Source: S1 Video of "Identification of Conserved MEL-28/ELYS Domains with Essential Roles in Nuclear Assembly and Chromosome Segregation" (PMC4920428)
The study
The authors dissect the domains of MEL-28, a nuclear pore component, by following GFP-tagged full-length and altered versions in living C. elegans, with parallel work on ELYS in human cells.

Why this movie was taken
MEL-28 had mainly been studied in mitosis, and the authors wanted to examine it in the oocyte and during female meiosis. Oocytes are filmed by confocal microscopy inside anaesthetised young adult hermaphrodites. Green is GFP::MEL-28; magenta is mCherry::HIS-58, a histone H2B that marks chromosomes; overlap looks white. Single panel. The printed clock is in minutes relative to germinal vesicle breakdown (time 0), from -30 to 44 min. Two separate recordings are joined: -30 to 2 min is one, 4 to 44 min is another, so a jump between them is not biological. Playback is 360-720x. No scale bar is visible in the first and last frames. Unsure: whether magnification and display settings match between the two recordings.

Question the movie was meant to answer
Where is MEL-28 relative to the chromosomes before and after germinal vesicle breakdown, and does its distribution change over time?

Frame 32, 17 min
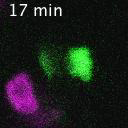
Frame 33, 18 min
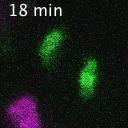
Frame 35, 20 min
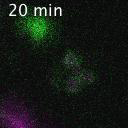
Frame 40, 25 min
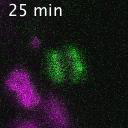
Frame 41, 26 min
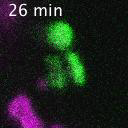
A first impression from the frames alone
The retained set loses MEL-28 after anaphase I and regains it at 25 min, while the presumed polar body set stays rich. Seen: both sets carry strong MEL-28 at 18 min. At 19-20 min one rounds up and stays MEL-28-rich, while the other breaks into loose clumps with little MEL-28 although its histone does not fall. It stays low until 24 min, then shows bright paired bands at 25 min. Inference: cytoplasm kept in the oocyte may strip MEL-28 from chromatin between divisions, which would help prevent nuclear assembly, and then reload it for meiosis II, while the extruded compartment escapes this control. Same-frame comparison of sister sets makes bleaching an unlikely cause.

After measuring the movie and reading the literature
Egg chromosomes briefly lose a nuclear pore protein
In one filmed worm egg, chromosomes kept after the first meiotic division lost over half of a nuclear pore protein within two minutes and regained it at the second division, while the discarded set kept it in every frame where it could be measured.

A fertilised C. elegans oocyte divides twice in quick succession, discarding a chromosome set each time. MEL-28, which seeds nuclear pores and sits at kinetochores, coats the chromosomes. The claim was that after the first division the kept set loses MEL-28 while the discarded set does not.

The caveat comes first: this is one oocyte in one plane, and no other movie opened covers the interval. Cause cannot be tested, as there is no kinetochore, membrane or cell-cycle marker and no blocked extrusion.

Within that limit the change is real. At 18 min both sets carry equal MEL-28 per histone (4.6 and 4.9). The kept set falls to 2.7 at 19 min and 1.75 at 20 min, while the other stays at 4.4-4.8. Histone does not fall by 20 min. The kept set is low in six of six frames from 19 to 24 min, then reads 3.8 at 25 and 4.5 at 26 min. The polar body set is clean in only two frames after the sets part, half hidden in a third, and out of view at 22-25 min. Focus, bleaching, aperture, threshold and crosstalk do not explain the fall.

The timing needs correcting. At 25 min the plates are already separating, so recovery belongs to anaphase II. The loss is partial, and reloading to prepare meiosis II is not supported.

Meiosis I gives mixed evidence. On histone-rich pixels MEL-28 also climbs into anaphase I, from 2.2-3.3 to 4.1-4.5, as a cell-cycle rule would predict. Over the whole aperture it hardly changes, because a MEL-28 cloud surrounds those chromosomes. Meiosis II chromatin is lower still (1.3-1.6), so something besides the cell cycle, perhaps weaker kinetochores or less MEL-28 nearby, may add to it. That the polar body escapes because it is cut off is a guess that fits. Late in the film it is not richer than the forming pronucleus.

Three GFP-MEL-28 embryo movies and Fig 3A show bright polar bodies, but without DNA reference.

The paper says MEL-28 persists on chromosomes through both divisions. Its Fig 1B, from this recording, shows a dim 23-min panel without comment. The nearest published pattern opened is the Ran-GEF, strong at both anaphases and faint at both metaphases. A 2016 paper on this protein in meiosis could not be opened. Next: several oocytes as z-stacks with kinetochore and membrane markers, and blocked polar body extrusion.

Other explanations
1. Focus, bleaching or scaling, <3%. Against: ratio survives defocus, same-frame sister control, recovery.
2. Channel crosstalk, <3%. Against: correction enlarges the effect.
3. Geometry alone (a surface coat cut differently when the plate turns), about 10%. For: the plate turns. Against: whole-aperture GFP more than halves with histone not lower at 20 min, six frames stay low, and end-on meiosis I chromosomes at 14 min read 4.62. A z-stack would settle it.
4. Kinetochore disassembly after anaphase I with weak rebuilding in meiosis II, about 35%, compatible with the best reading. For: the source calls the meiotic signal kinetochore-like and says kinetochore disruption blocks MEL-28 on mitotic chromosomes; it would explain why meiosis II is lower than meiosis I. Against: MEL-28 returns at anaphase II. Untested.
5. Less MEL-28 available near the spindle in meiosis II, about 15%. For: the surrounding cloud is also much weaker. Against: fast return at 25 min.
6. Polar body traps or compacts MEL-28, about 30%, overlapping. For: polar bodies stay very bright later; here the P ratio does not rise, so compaction without gain fits.

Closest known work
Nearest opened: PMC11222656, C. elegans RAN-3 (Ran-GEF), strong on chromosomes at anaphase I and II, faint at metaphase I and II. Same: low between the anaphases, high at anaphase II. Differs: other protein; passages read do not compare polar body with kept set.
PMC4920428 (source; opened): same recording; dip visible in Fig 1B, text says persistence.
PMC10668030 (opened): BAF-1 on oocyte chromatin at anaphase II onset; other protein, passages read do not cover the earlier interval.
PMC10355831 (opened): MEL-28 moves to kinetochores in zygote mitosis only.
PMC7289584 (opened): review that led to PMC5094371.
PMC5094371 (Hattersley 2016, nucleoporin docking PP1 in meiosis; not in the open collection): unread, and the likeliest earlier report.
Left as new, if that paper lacks it: the timed, partial MEL-28 loss from the kept set and its same-frame absence in the polar body set.

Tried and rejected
Thresholded segments merged neighbours; replaced by hand-placed apertures. First masks mixed text or magenta bodies into P or Kl at 17, 21, 23, 28 and 29 min; replaced. P at 22-25 min dropped as out of view. My earlier view that low MEL-28 is peculiar to meiosis II was rejected: chromatin pixels in meiosis I are also lower before anaphase. P's ratio drifts down late (4.12 at 28, 4.03 at 29 min) while the forming pronucleus is 5.28-5.82, so the polar body is not richer than the kept set at the end. Later polar bodies lack a histone reference. Searches for first-polar-body nuclear state and kinetochore reload gave no direct report.

